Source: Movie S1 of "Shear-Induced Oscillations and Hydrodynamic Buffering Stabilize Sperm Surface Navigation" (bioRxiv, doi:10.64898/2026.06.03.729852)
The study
The authors put bovine sperm in a microfluidic chamber 197 µm high, drive flow through it with a syringe pump at different strengths, and track how the cells move and orient near the flat walls. They focus on rolling sperm, whose flagellum beats in three dimensions while the head rolls.

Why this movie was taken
It is the example for the condition with no flow, to be compared with movies taken in weak and strong flow. The images are phase contrast, with no fluorescent marker. It is a single panel viewed onto the wall: x runs to the right (the flow axis when the pump is on) and z runs down; distance from the wall is perpendicular to the image. The yellow line appears to be the track of one sperm head, though the paper does not explain it. The printed clock runs from 0 to 6533 ms over 99 frames, about 67 ms apart. Scale bar 50 µm.

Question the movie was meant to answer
How does a sperm move and change its heading near a wall when there is no flow?

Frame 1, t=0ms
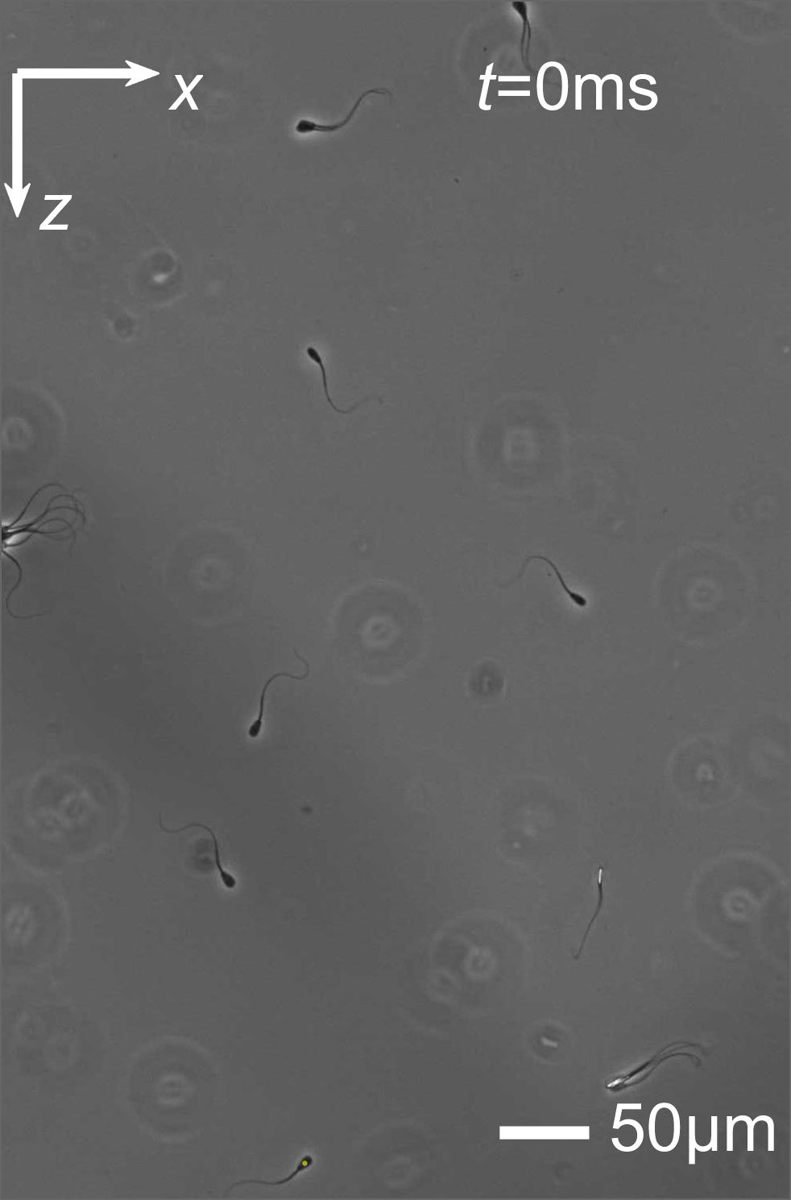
Each bovine sperm is a self-propelled cell: dynein motors slide microtubules in the axoneme, bending waves pass down the flagellum, and viscous drag on those waves pushes the flat, paddle-shaped head forward. Inertia is negligible at this scale, so a cell's path directly reflects its beat and its surroundings. In rolling sperm the beat is three-dimensional, and its torque turns the head about the long axis. In other work, sperm gather near walls through hydrodynamic and steric interactions, and a chiral beat next to a surface can bend their paths. With the pump off, no imposed shear should steer them, so any turning should come from the beat, the wall or encounters with other cells.

At this moment several sperm lie in the focal plane, presumably near the wall, with whole flagella sharply resolved and headings pointing in many directions, with no obvious common alignment. Most heads look broad and dark, probably face-on, while the close-up cell's head is narrow and bright, probably edge-on; alternation between these views would reveal rolling. Ringed, blurred cells lie at other depths, and two clusters have heads together and several tails. The marked sperm points toward +x and slightly −z, its track just starting. One frame cannot establish swimming or turning.

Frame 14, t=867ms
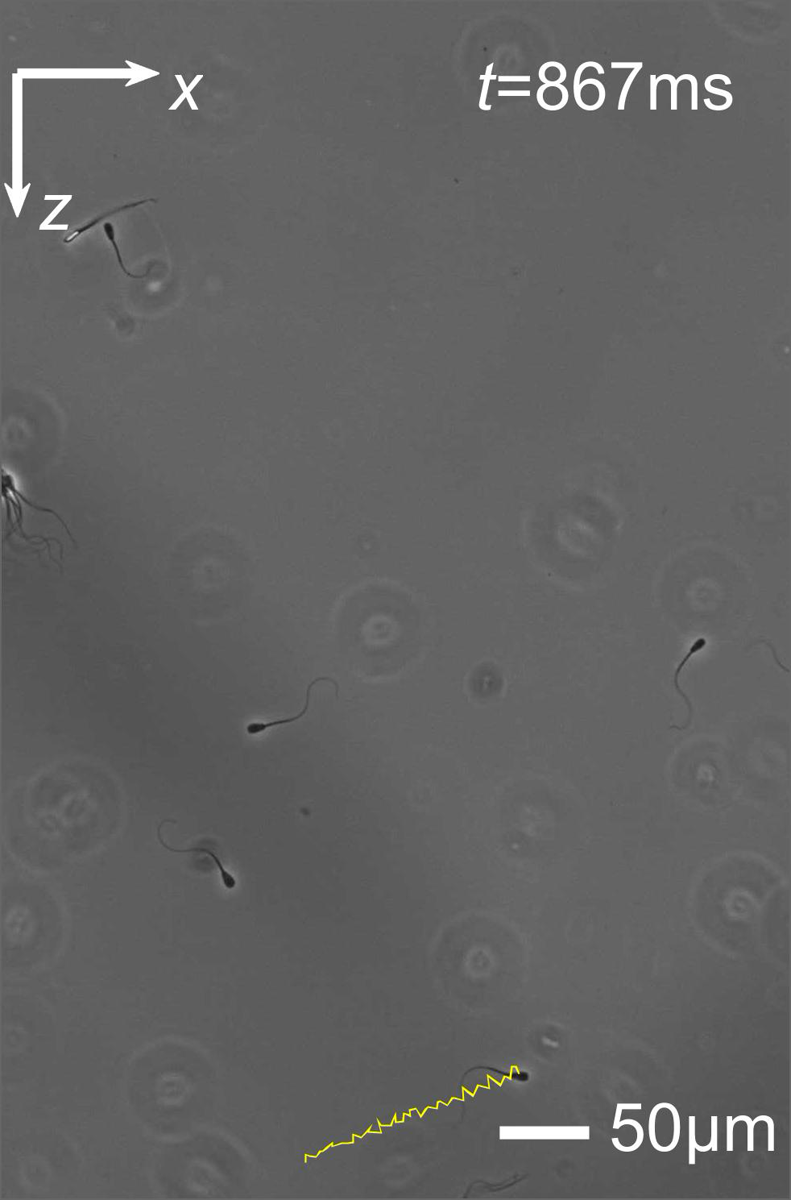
The free sperm are swimming under their own flagellar thrust and rolling as they go. The marked cell advances about 125 µm, near 150 µm/s, along an almost straight course toward +x and slightly −z. Its head swings from side to side at each step, probably because the head must counter the lateral force and torque of each bending wave. Several other swimmers alternate between dark, broad heads and bright, narrow ones, as expected if they roll, although in mouse sperm an incomplete roll gives a similar flash (PMC4354980). Other work on bovine sperm found that rolling averages out an asymmetric beat and keeps swimming progressive (PMC8387022).

Free cells cover similar distances in different directions, as expected without a current. A small bundle of three or four sperm, with heads and flagella aligned, swims out of view near 140 µm/s, so joined cells need not lose speed. Two single sperm beat vigorously but stay put, their heads, dark throughout, probably stuck to the wall. The upper one is already swivelling about its head, some 30° clockwise, while the lower one only rocks. The many-tailed cluster at the edge turns its tail fan from +x toward +z, probably from unbalanced thrusts of joined cells.

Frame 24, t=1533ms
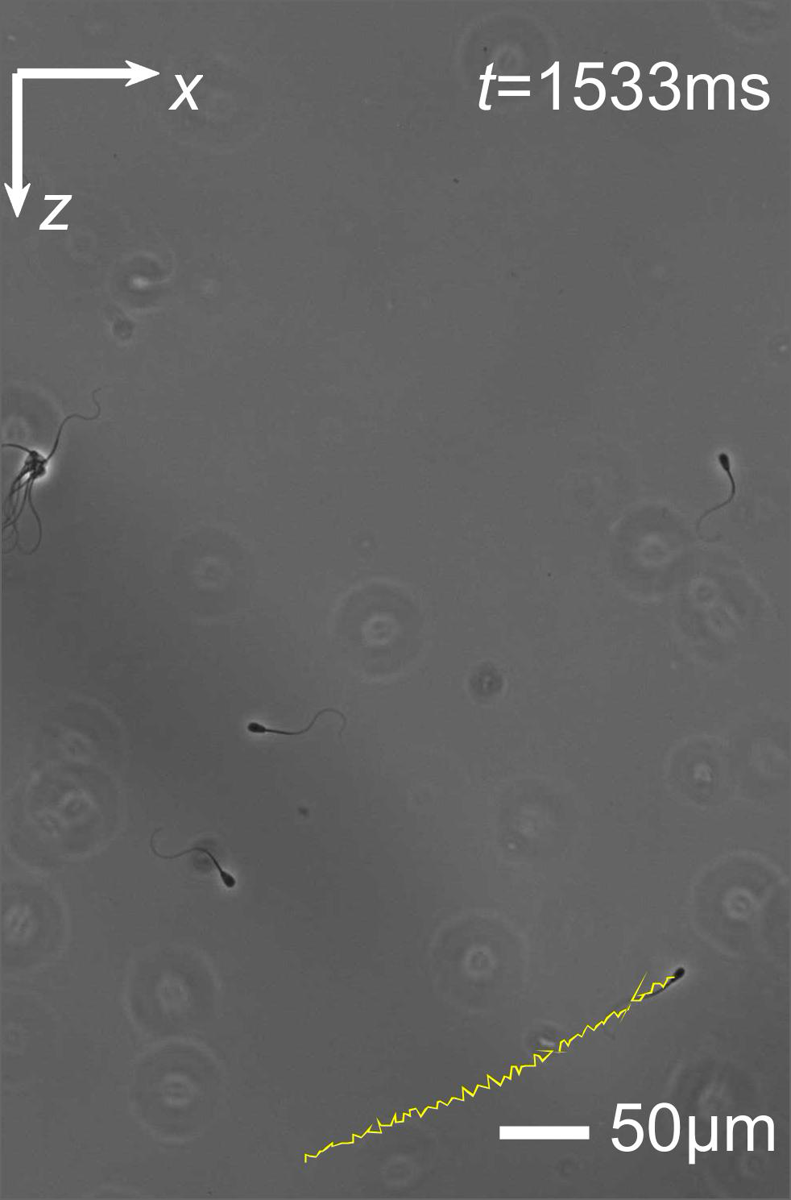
The marked sperm is now turning gradually under its own power. It holds its speed (about 100 µm in 667 ms, near 150 µm/s), but its heading tilts some 15° further toward −z, giving the path a shallow anticlockwise bend. With no imposed flow, a small persistent bias is plausible: rolling averages out most beat asymmetry, while a chiral beat against the wall leaves some turning torque. Random reorientation could also explain so small a bend. The sharp spike late in the track is probably a tracking error, not a real head swing.

A second free swimmer covers a similar distance almost straight toward −z, its head alternating dark and broad with bright and narrow as it rolls, so not all cells bend equally. Two sperm cross and leave toward −x without sticking together.

The anchored pair keep beating with dark, stationary heads, supporting adhesion that blocks rolling. The upper one swivels another 30° or so clockwise, so its beat produces a steady turning torque; any turn of the lower one is hidden by its rocking. The cluster continues rotating clockwise and moves only about 20 µm, probably because its opposing flagella partly cancel one another's thrust.

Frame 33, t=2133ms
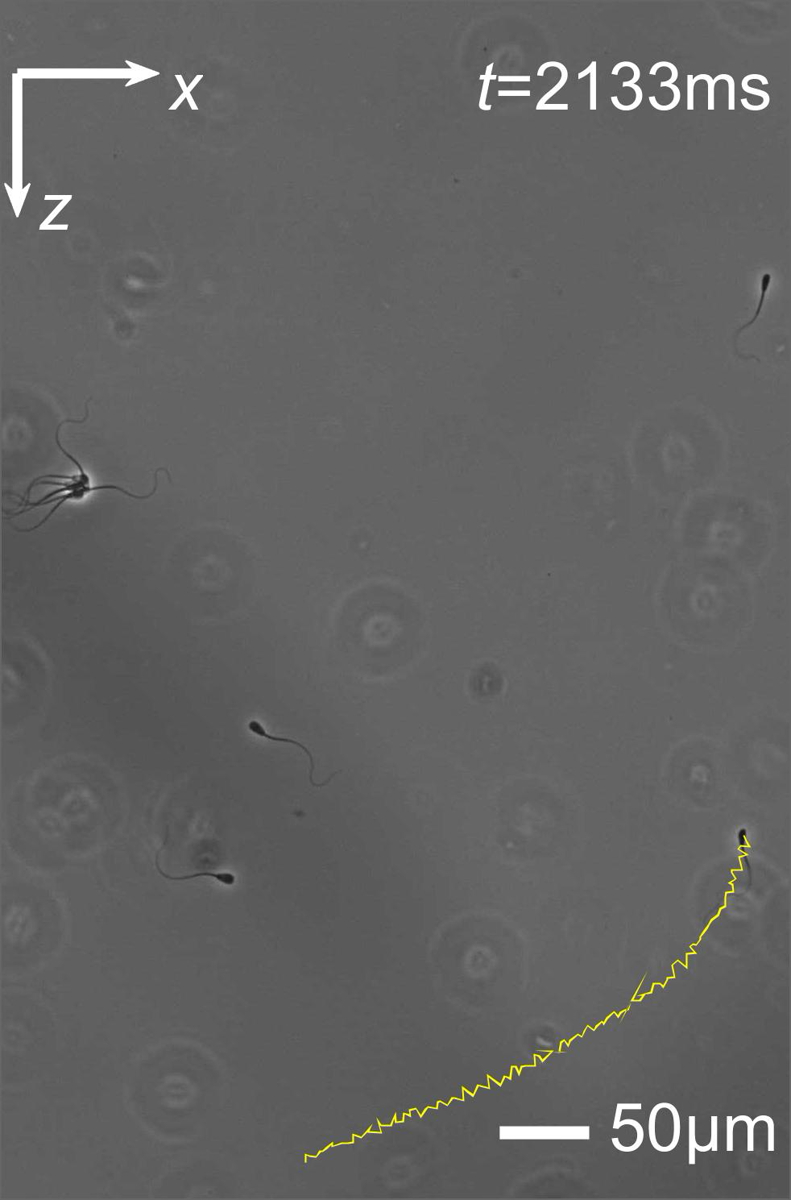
The marked sperm is making a sustained anticlockwise turn while still swimming and rolling. It covers about 88 µm in 600 ms, near 145 µm/s, while its heading swings roughly 35°, from midway between +x and −z to mostly −z. The bend has tightened to about 55° per second without the cell slowing, so a steering torque has probably grown relative to thrust. Its steady direction now favours a beat or wall bias over purely random reorientation, though an encounter with a cell at another depth remains possible.

The second free swimmer, also rolling, runs near 170 µm/s toward −z with its heading wandering by only a few degrees. Turning torque therefore differs between cells swimming at similar speed, as might be expected if beat asymmetry or wall distance varies between them.

The two tethered sperm pivot in opposite directions around fixed heads, the upper about 30° clockwise and the lower some 20° anticlockwise, turning lateral flagellar force into rotation. The cluster travels a little over 20 µm, somewhat faster than before: most of its tails trail behind the joined heads, so their thrusts probably cancel less completely.

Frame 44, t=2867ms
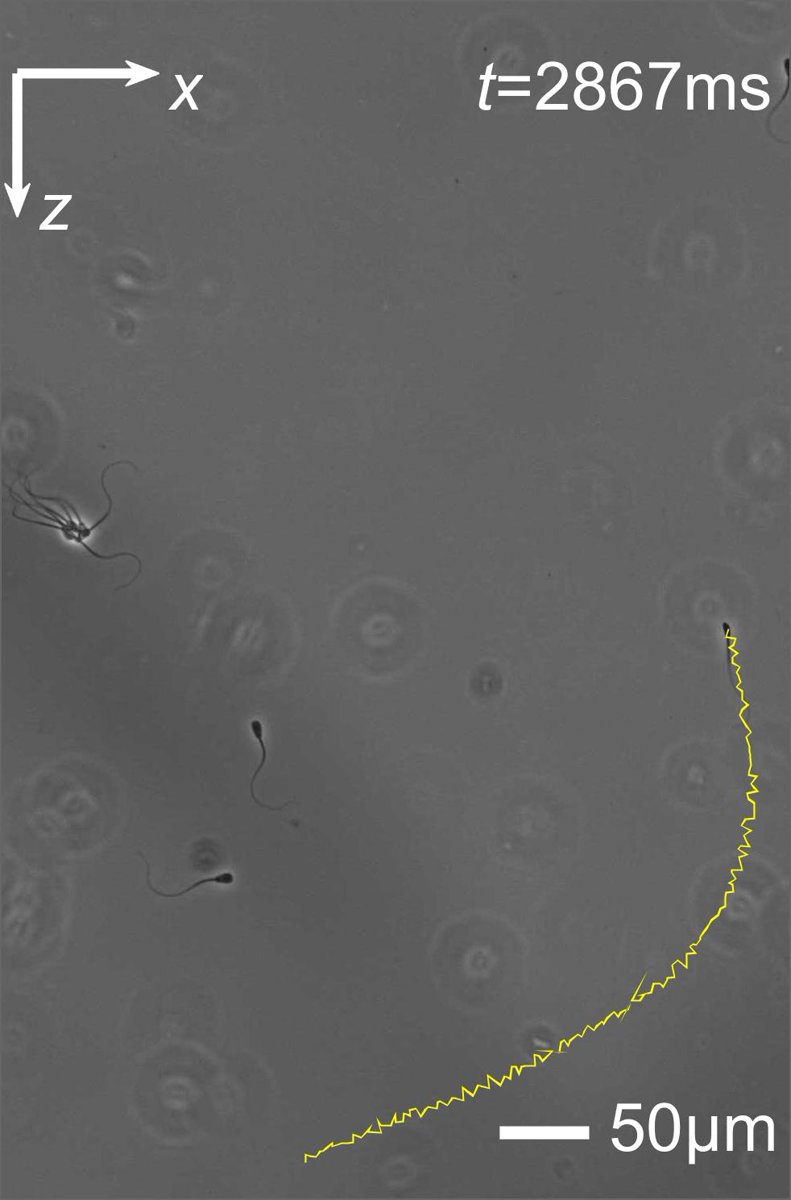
The marked sperm keeps turning anticlockwise under its own beat, but more gently. It swims about 115 µm in 733 ms, near 155 µm/s, while its heading passes through −z and tips slightly toward −x, a change of roughly 25–30°, mostly early in the interval. Its steering bias therefore keeps its sign but varies in strength while speed barely changes, perhaps through small shifts in beat asymmetry, head tilt or wall distance; a past encounter could also have added to the sharper bend.

The second rolling swimmer reaches the edge of the field near 170 µm/s. Since the start its heading has also drifted anticlockwise, but only about 20° in nearly 3 s, so the two share a turning sense while rolling near a wall does not impose one fixed curvature.

The tethered sperm still pivot oppositely. The upper one turns nearly 50° clockwise and speeds up after about 2500 ms, perhaps as its adhesion yields. A blurred swimmer at another depth passes about then, but any influence is uncertain. The lower one turns some 20° anticlockwise.

The cluster turns perhaps 45–60° clockwise while moving only 25 µm: its joined flagella generate net torque but little net thrust.

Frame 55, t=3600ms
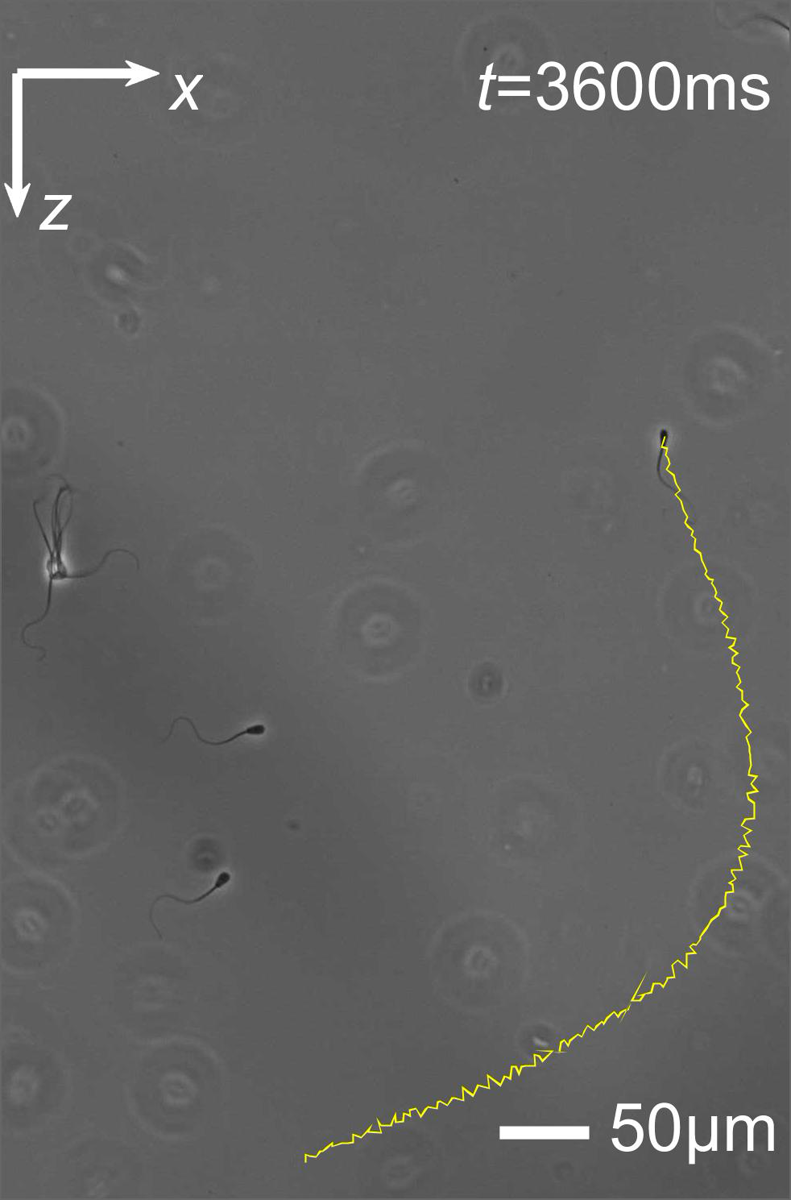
The marked sperm has almost stopped turning while still swimming at full speed. It covers about 114 µm in 733 ms, near 155 µm/s, but its heading tips only some 5° further toward −x, so its turning torque has faded without loss of thrust. This argues against a fixed beat asymmetry driving it in a circle; rolling may now be averaging out the bias better, or head tilt or wall distance may have shifted. It also passes a blurred cell at another depth without an obvious kink, which weakens the encounter explanation a little.

The upper tethered sperm pivots roughly 100° clockwise around a stationary, persistently dark head, from −z to +x, about twice as fast as in the previous interval. Its wall attachment therefore holds the head in place yet lets it swivel under flagellar torque. The lower one turns some 40° the other way, anticlockwise, beneath the rocking of its beat.

The cluster turns another 60° or so clockwise and moves about 20 µm, its unbalanced flagella still producing mostly spin.

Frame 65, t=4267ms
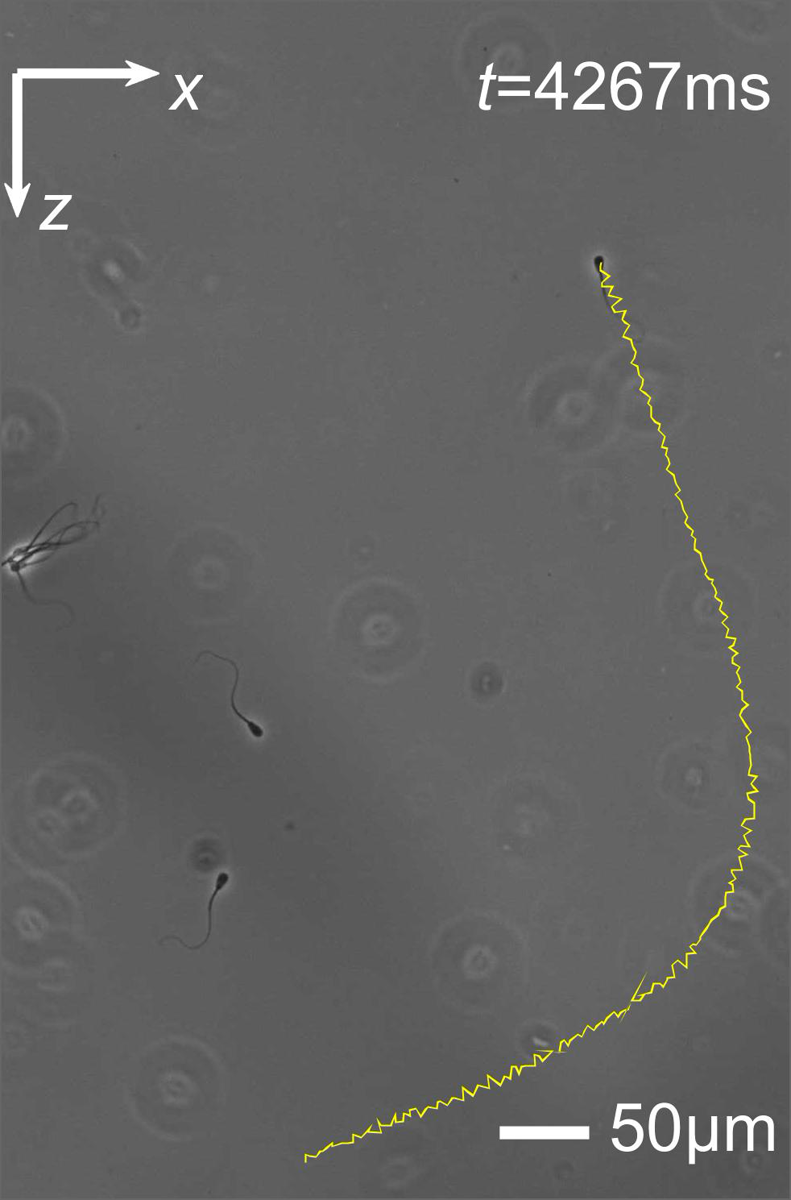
The marked sperm holds a nearly straight course for most of this interval, then starts to turn again. It swims about 104 µm in 667 ms, near 155 µm/s; its heading tips only a couple of degrees until about 3900 ms, then some 5–8° further toward −x by the end. Thrust is unchanged, so the turning torque again varies separately from it. The cell is still rolling: its head goes from narrow and faint to broad and dark, then briefly thin and bright, then dark again. Since it also rolled through its sharp bend, rolling alone does not guarantee a straight path; beat asymmetry, head tilt or wall distance probably changed. The new turning begins as it passes close beside a blurred cell, in projection. Their depth separation is unknown and the turn has the same sense as before, so an effect of that cell is possible but not needed.

The upper tethered sperm swivels another 60–65° clockwise about its fixed head. The lower one turns about 20° anticlockwise.

The cluster turns roughly 50° clockwise and drifts about 20 µm toward −x, heads leading, with most visible tails trailing.

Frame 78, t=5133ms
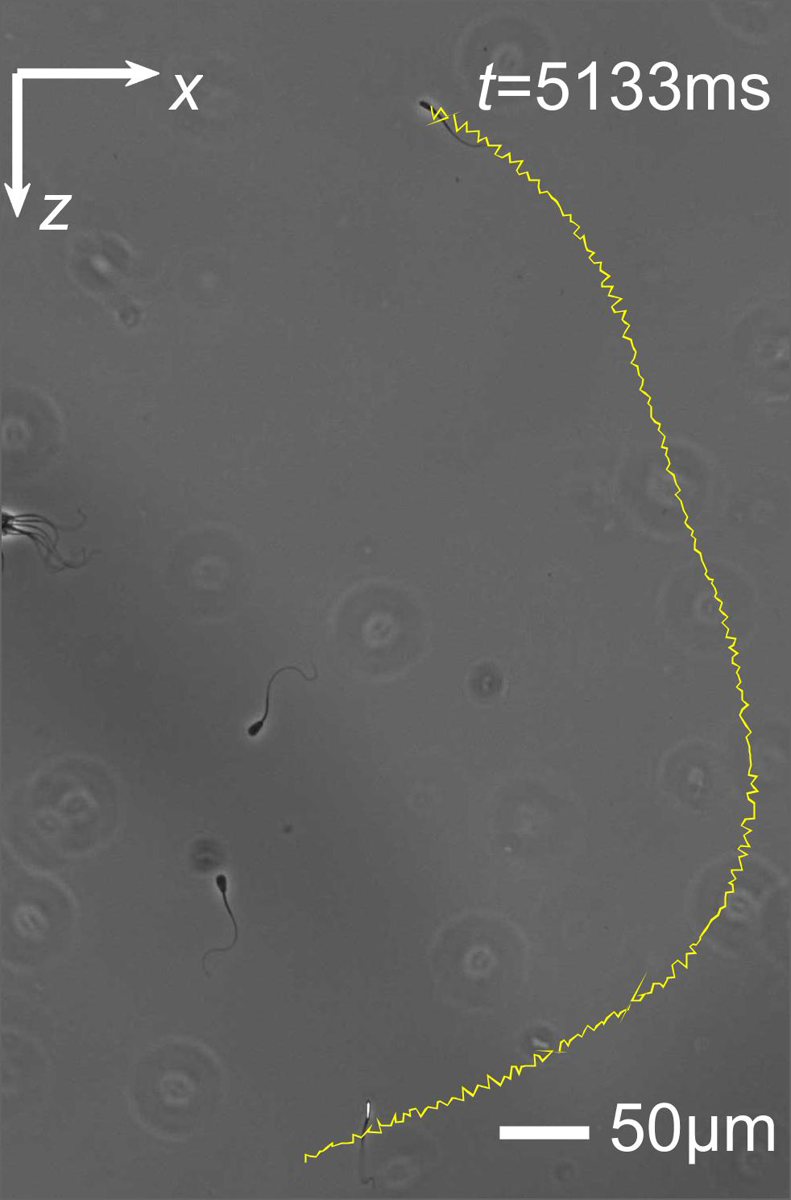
The marked sperm's steering torque is strong again, with the same sign as before. It swims about 130 µm in 867 ms, near 150 µm/s, while its heading swings roughly 40° anticlockwise, from near −z to mostly −x, at a fairly steady 40–45° per second. A second bend in the same sense, separated by a nearly straight run, makes purely random reorientation less likely. It suggests a persistent handed bias, probably from a chiral beat near the wall, whose strength varies with beat shape, head tilt or wall distance. No in-focus neighbour approaches, so direct contact is an unlikely cause.

Another free sperm enters heading toward −z, its head alternating bright and dark as it rolls.

The tethered pair keep swivelling oppositely: the upper cell turns about 60° clockwise and the lower about 45° anticlockwise. Each head stays put, so their torques probably differ in sign through beat asymmetry or attachment geometry. In mouse sperm tethered at the head, the spin direction depends on which face of the head is toward the viewer (PMC4354980). The cluster turns another 45–60° clockwise.

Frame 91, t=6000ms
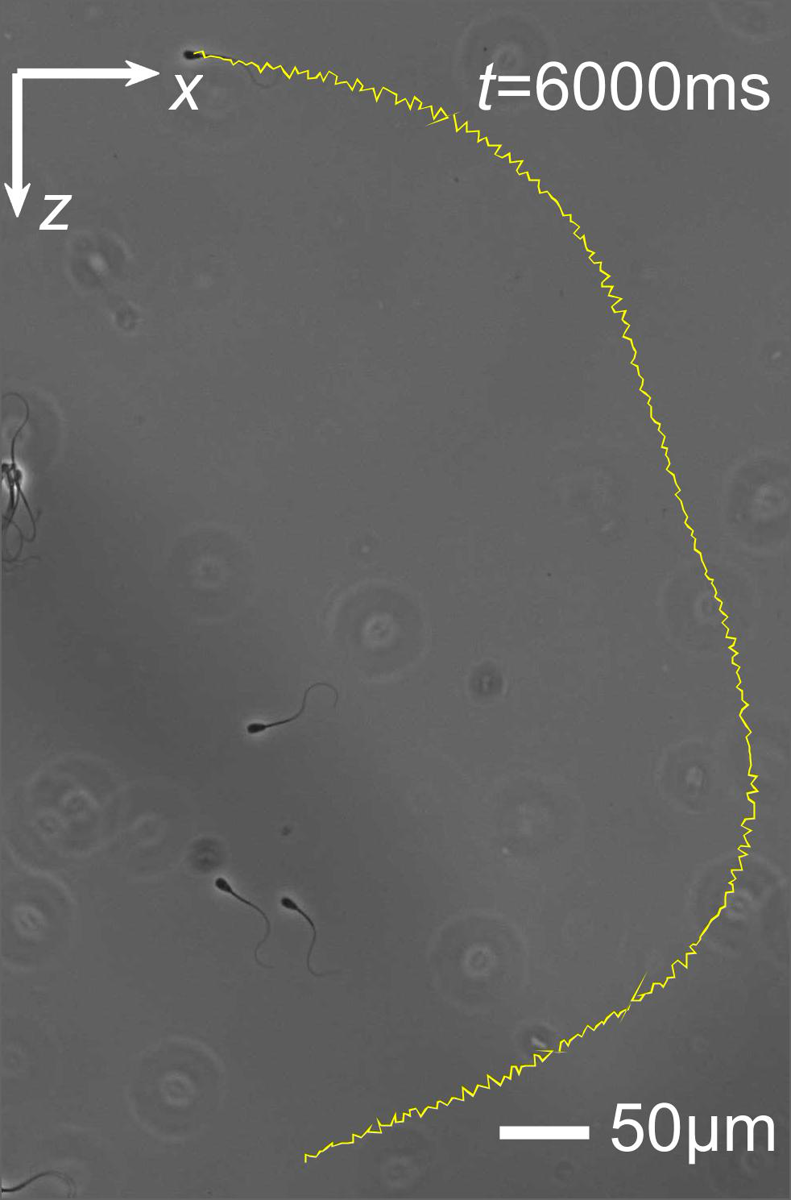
The marked sperm is still turning under its own beat in the same handed sense, but its steering torque has weakened again. It swims about 135 µm in 867 ms, near 155 µm/s, while its heading swings another 15° or so anticlockwise to almost −x. Its head is briefly thin and bright between dark views, so it keeps rolling. Without imposed flow, it has now nearly reversed direction, turning about 145° in all with little change in speed. That fits a persistent but variable bias, probably from a chiral beat near the wall, better than purely random reorientation.

The newly arrived rolling sperm, swimming near 145 µm/s, also bends anticlockwise, by some 40–50° from −z toward −x, before any visible contact with the tethered cell it nears. It turns nearly as sharply as the marked cell at its tightest. With the earlier swimmer's gentle anticlockwise drift, this suggests a shared handedness of differing strength.

The tethered pair keep swivelling oppositely, the upper more slowly at roughly 30–35° clockwise and the lower about 40° anticlockwise. The cluster turns its main tail fan from +x to +z and drifts a little over 20 µm toward −z, most tails trailing.

